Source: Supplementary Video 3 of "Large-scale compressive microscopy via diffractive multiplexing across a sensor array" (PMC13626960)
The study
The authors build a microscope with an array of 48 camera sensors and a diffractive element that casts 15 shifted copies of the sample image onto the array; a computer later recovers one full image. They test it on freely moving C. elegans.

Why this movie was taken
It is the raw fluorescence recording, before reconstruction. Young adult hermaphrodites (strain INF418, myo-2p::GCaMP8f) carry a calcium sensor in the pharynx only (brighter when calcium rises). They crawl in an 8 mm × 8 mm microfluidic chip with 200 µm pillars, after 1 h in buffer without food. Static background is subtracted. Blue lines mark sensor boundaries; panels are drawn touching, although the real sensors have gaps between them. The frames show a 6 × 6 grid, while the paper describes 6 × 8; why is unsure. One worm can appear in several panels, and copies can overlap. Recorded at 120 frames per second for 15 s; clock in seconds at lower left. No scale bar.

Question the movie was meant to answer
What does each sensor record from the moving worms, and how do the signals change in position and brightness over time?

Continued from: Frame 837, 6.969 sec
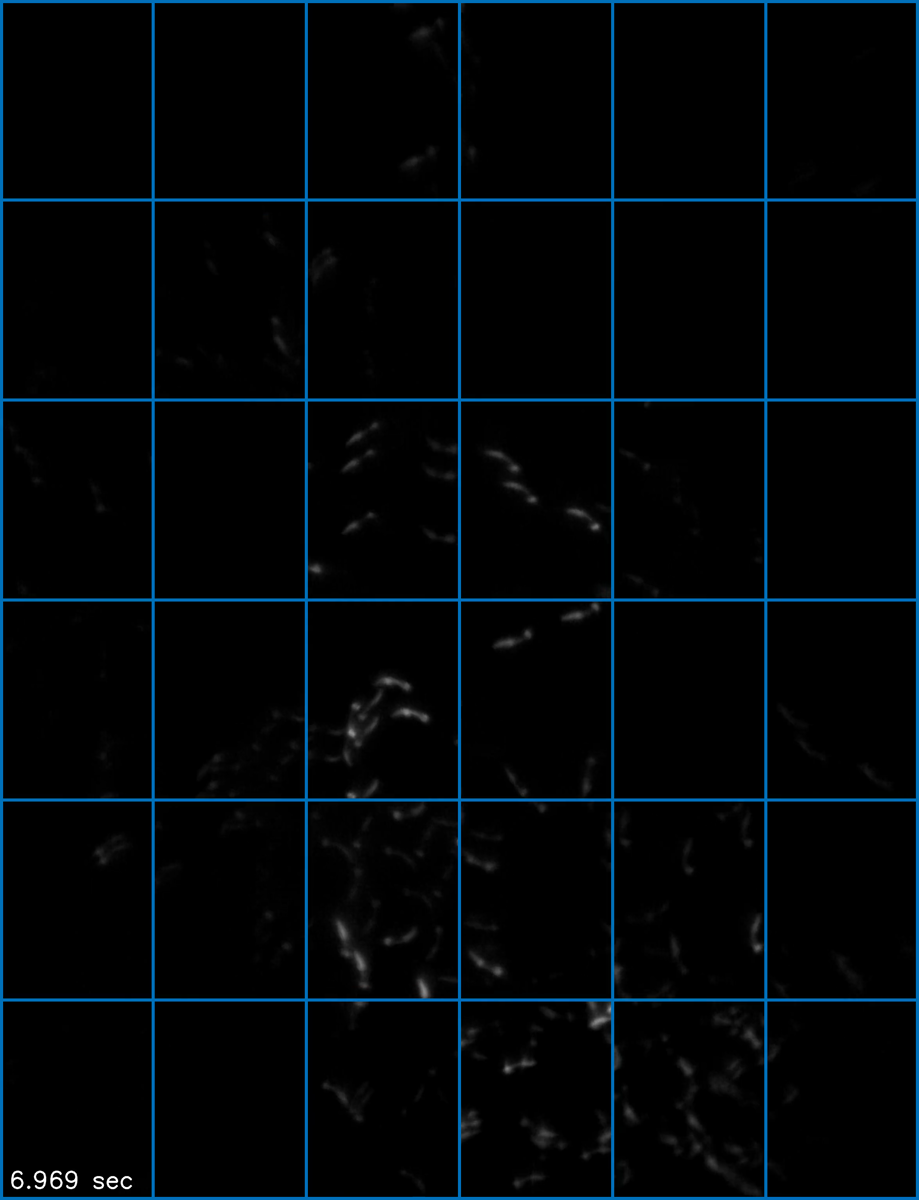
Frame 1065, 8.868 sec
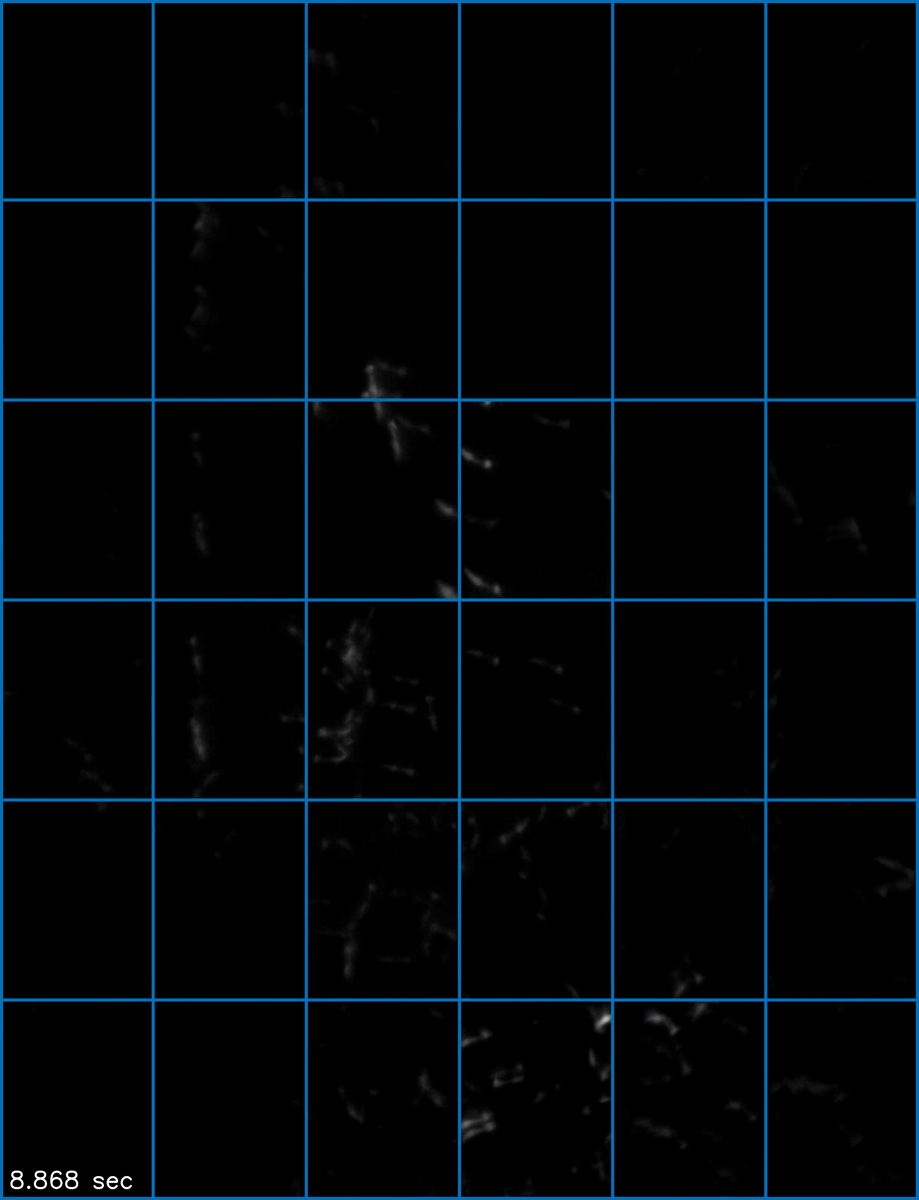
The worms keep bending their heads while pumping becomes sparser. Several pharynges shine brightest around 7.5 to 7.9 s because many pump then: the reconstructed video of this recording shows eight of twelve tracked pharynges peaking in those 0.4 s, several of them twice, about 0.2 to 0.3 s apart. The raw array brightens with them, though the central tangle also gains from crossing copies. A trio near the array's edge reverses its tilt as it brightens, then is mostly gone by 8.2 s.

Pulses still recur later. Near the middle, one pharynx lights in all its copies at about 8.28 s, darkens by 8.4 s and lights again at about 8.53 s. But across the tracked worms the count falls to roughly 1.3 to 1.6 pulses per second each, from more than 2 between 3 and 7 s. By 8.87 s most pharynges are fainter. Fewer pumps explain part of this; the signal between pulses also drops in several worms, through lower resting calcium, bleaching or movement into weaker optical paths. The branched shape now visible is probably crossing pharynx copies.

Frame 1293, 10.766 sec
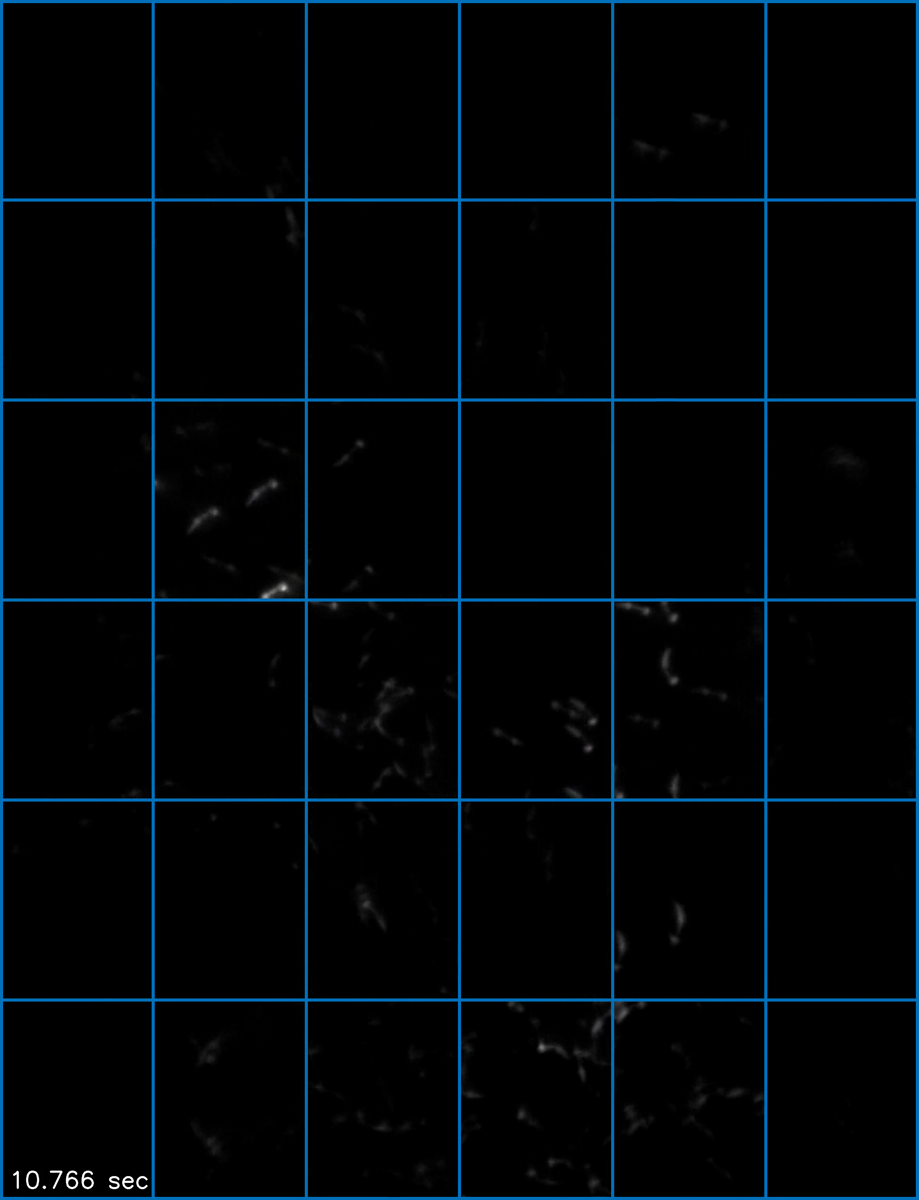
The worms' body-wall muscles keep throwing the heads from side to side, and most pharynges now pump in short bursts separated by silences. Many bursts are pairs of pulses about 0.15 to 0.25 s apart: one fast-bending worm fires near 8.9 and 9.05 s and again near 9.75 and 9.9 s, another near 9.35 and 9.55 s. In other work the pharyngeal muscle makes its own rhythm only while nerves supply acetylcholine [PMC4791602], so brief bursts could mean weak or intermittent drive in these unfed worms.

The central tangle sharpens into parallel streaks around 10.35 to 10.45 s because one pharynx pumps there: silent since about 9.3 s, it rises within 0.15 s, peaks at 10.4 s and fades by 10.55 s, with little change in angle. Left of centre, a pharynx is bowed and crosswise at 10.1 s, steep at 10.4 s and tilted the opposite way by 10.77 s, its probable terminal bulb distinct throughout, as expected when a bending head flexes the organ. The branched shape is gone by 9.17 s, supporting crossing copies.

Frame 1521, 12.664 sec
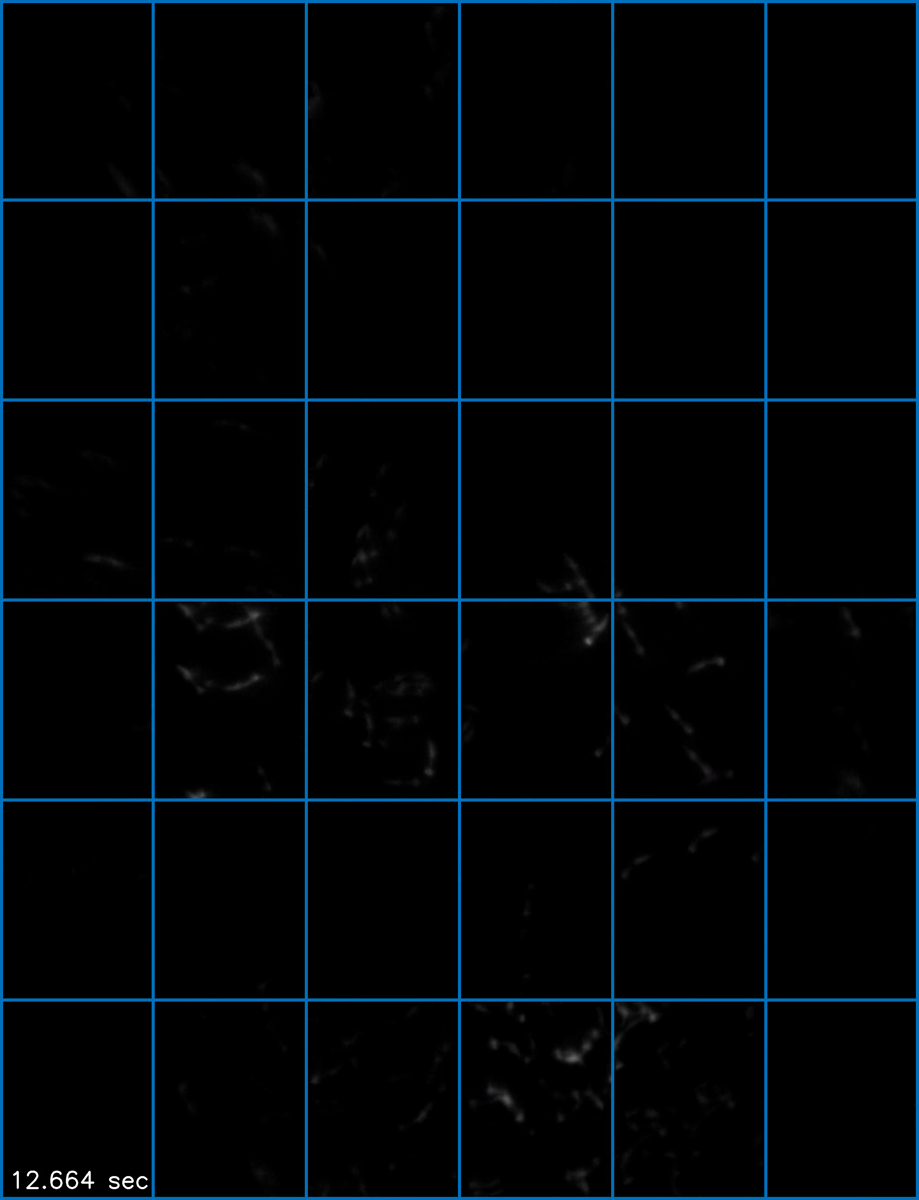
The body-wall muscles keep swinging the heads, and pumping is now rare enough that most pharynges are dark at any moment. Left of centre, one pharynx swings from oblique to nearly lengthwise by 11.07 s, pulsing near 10.85 and 11.05 s, then fades as its images blur, so relaxation and defocus probably both contribute.

The clearest pumps come from an isolated pharynx right of centre. It lights at 12.0 to 12.1 s, falls to about half by 12.20 s, returns to full brightness at 12.30 s and is down to 40% by 12.47 s, while its rod swings roughly 100 degrees. No crossing copies are evident there. Two pulses 0.2 s apart are a pair of pumps, and the loss of signal afterwards is mainly calcium being cleared, since the pharynx remains in view but dim. Corpus and probable terminal bulb brighten together.

Three bowed, stacked arcs near the middle at 12.02 s, probably copies of one pharynx flexed by its head, give way to a tilted cluster by 12.34 s. A few tracked worms show no clear pulse in this whole interval.

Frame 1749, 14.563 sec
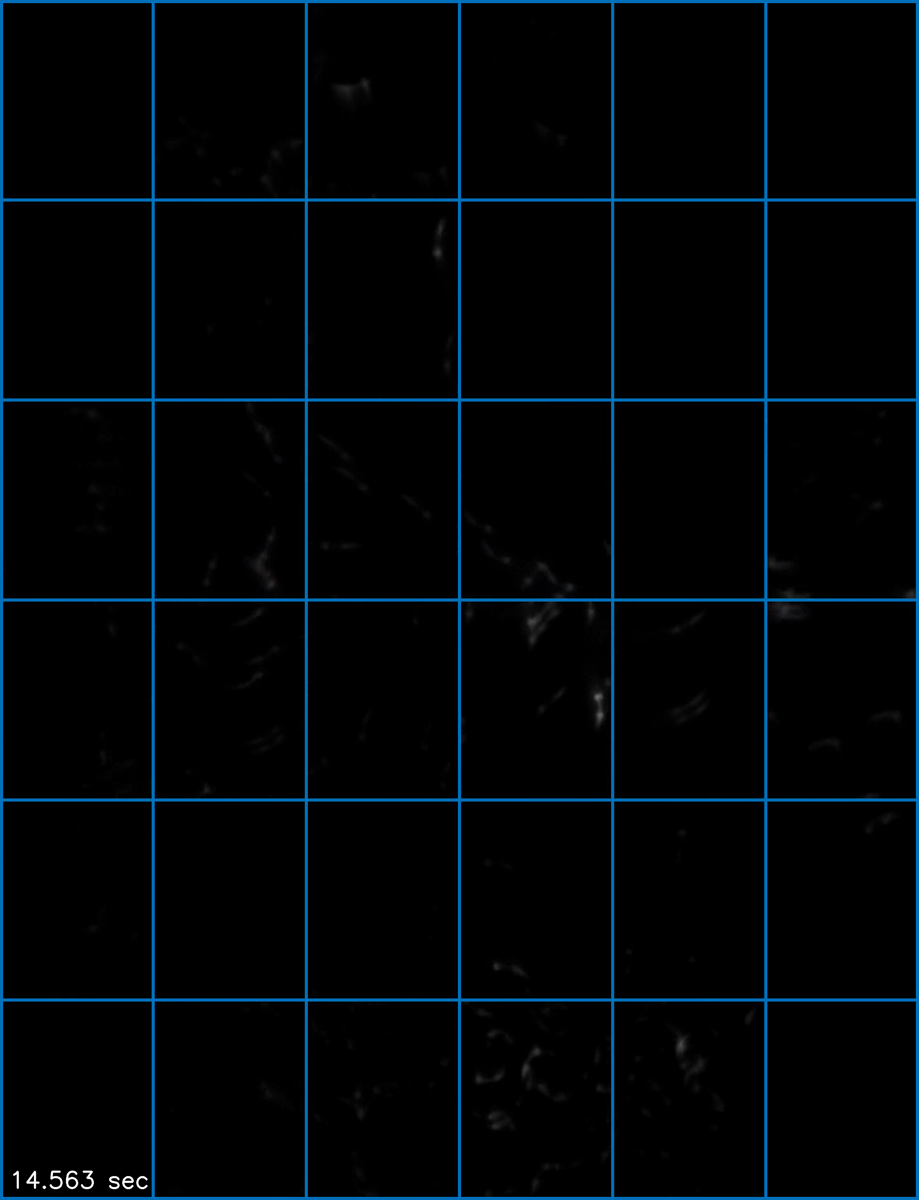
The body-wall muscles keep the heads bending, while pumps come singly or in pairs with long pauses. Left of centre, three evenly spaced pharynx images light together just before 13.9 s: they double within 0.1 s, peak at 13.95 s and fall below their starting level by 14.1 s without shifting. Such a shared, stationary pulse in matching copies fits one pump, with calcium entering and then being cleared, far better than arrival or departure. The reconstructed video of this recording shows a previous pulse in this pharynx about 1 s earlier.

In the bottom row one streak flares at about 12.85 s and is at half its peak by 13.0 s with little movement, then flares again near 14.07 s, so that pharynx also pumps about once a second. Another, left of centre, fires a pair near 13.43 and 13.62 s. Right of centre, a bulb-bright pharynx is lengthwise at both 14.24 and 14.56 s; if it is one worm, its signal persisted as it moved. The long diagonal chain at 14.56 s is probably several pharynx copies in line.

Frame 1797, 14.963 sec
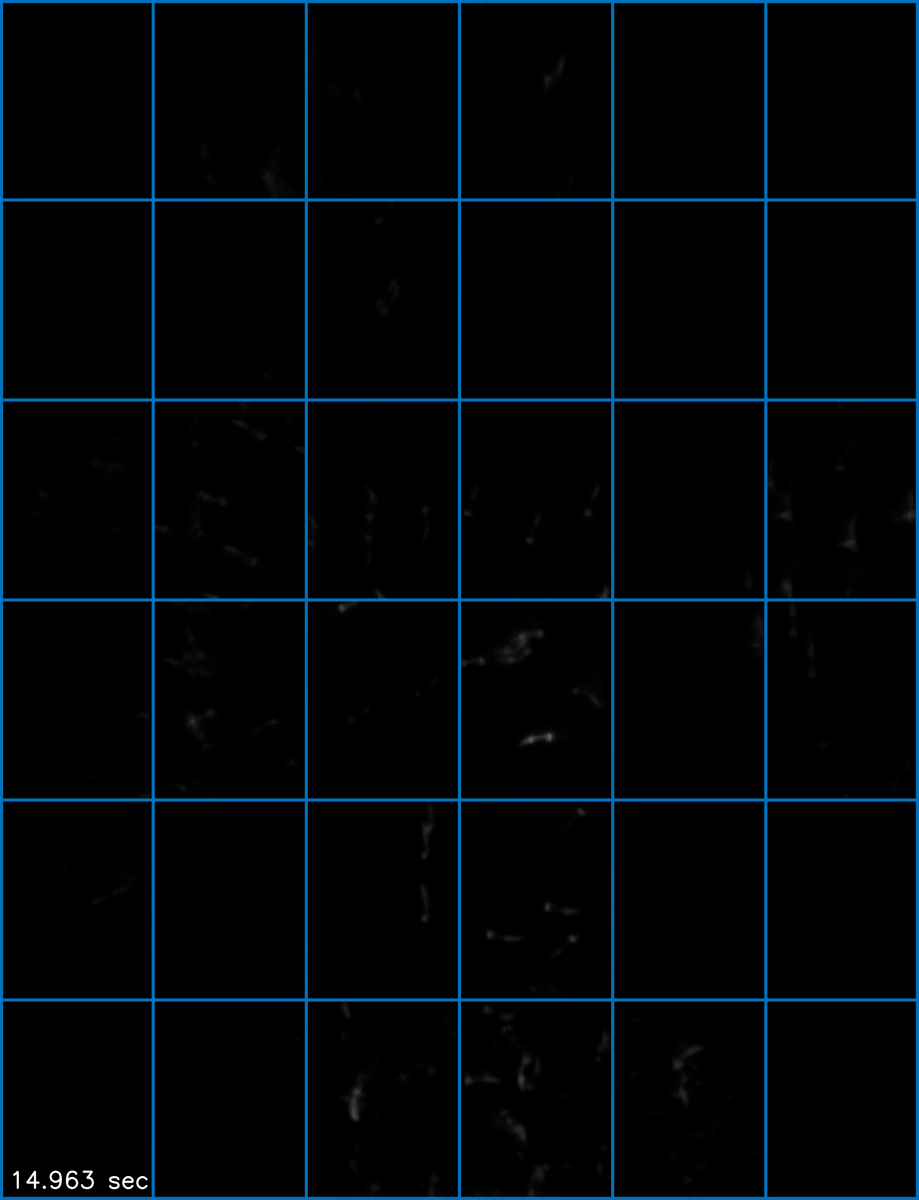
The body-wall muscles drive one more clear head bend before the recording ends. The bulb-bright pharynx right of centre swings its rod from lengthwise to crosswise in about 0.25 s, then slows and starts to tilt back by 14.96 s, as expected when the opposite muscles take over. Its probable terminal bulb stays bright throughout, so this turn caused no obvious loss of signal.

Pumping is at its sparsest. Near the middle, three separate copies of one pharynx brighten together by 14.69 to 14.76 s, then fade by 14.89 s with little further turning, which is the length and shape of a single pump. Lower down, another trio lights up between 14.81 and 14.89 s, then turns towards crosswise; excitation or arrival in focus could explain it. Few other pharynges change brightness on their own. The diagonal chain breaks apart by 14.76 s, supporting aligned copies. The worms thus end still bending their heads but pumping far less than in the first seven seconds.

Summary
GCaMP8f reports calcium only in pharyngeal muscle, which contracts to pump food, while unlabelled head and body-wall muscles carry the organ around. For about 0.2 s the pharynges were steady and most heads nearly still. Between about 0.2 and 0.8 s one pharynx after another began to pulse, and the heads began bending fast. Each pulse rose within about 0.1 s and fell to half in a similar time, in all clear copies at once and with no loss of sharpness, so these are calcium transients of pumping. The central pharynx peaked near 3.2, 3.4, 3.65 and 3.9 s, about 4 Hz, and another at 4.92 and 5.10 s. Pumping averaged over 2 pulses per second per worm from 3 to 7 s, then thinned to single pulses and pairs about 0.2 s apart (12.1 and 12.3 s), with about one pulse per second or fewer after 10 s. Heads bent out of step, mostly at about 0.7 to 1.7 Hz. Some bends were deep: the central pharynx swept about 150 degrees one way from 3.17 to 4.0 s before turning back. Pharynges often curved with the head, rod ahead of the probable terminal bulb.

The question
The movie answers this well for single, uncrossed images and poorly for crowded ones. Each sensor records moving, turning pharynges, often as matched sets that keep their spacing. Brightness changes on three scales: pulses of about 0.2 s that matching copies share, which report calcium; jumps where copies cross, align or leave a sensor (3.6 s, 4.25 s); and a slow rise to about 3.4 s followed by a fall to about a third of the starting signal. The slow fall mixes fewer pumps with dimmer signal between them, from lower calcium, bleaching or weaker optical paths. Some panels stay nearly dark while the lower central ones are crowded. The reconstructed video of the same recording follows up to twelve worms and shows the same pulses at the same times, which supports reading them as calcium; worm number and identity cannot be read from the raw panels alone.

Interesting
1. Worms began almost still and silent, then pumped and bent strongly, then pumped less. In other work short-wavelength light stops pumping, which then resumes in a burst [PMC8331187], so excitation light may have driven this sequence. Confidence is moderate for the pattern, low for the cause, because light onset is not recorded. Test by starting the camera before the light, with intensity steps and *lite-1; gur-3* mutants.

2. Corpus and probable terminal bulb brightened together in most pumps, as expected if one action potential excites both. In some pharynges the bulb outshone the rod mainly between pumps, so resting signal may be higher there or the bulb may hold more sensor. A co-expressed red protein would separate these.

3. Pumping shifted from trains to pairs and single pulses while heads kept bending, so the two rhythms seem separately controlled. Whether pumps favour a bend phase was not tested. Compare pulse times with bend phase in reconstructed worms, with and without food or serotonin, which excites the pharynx.

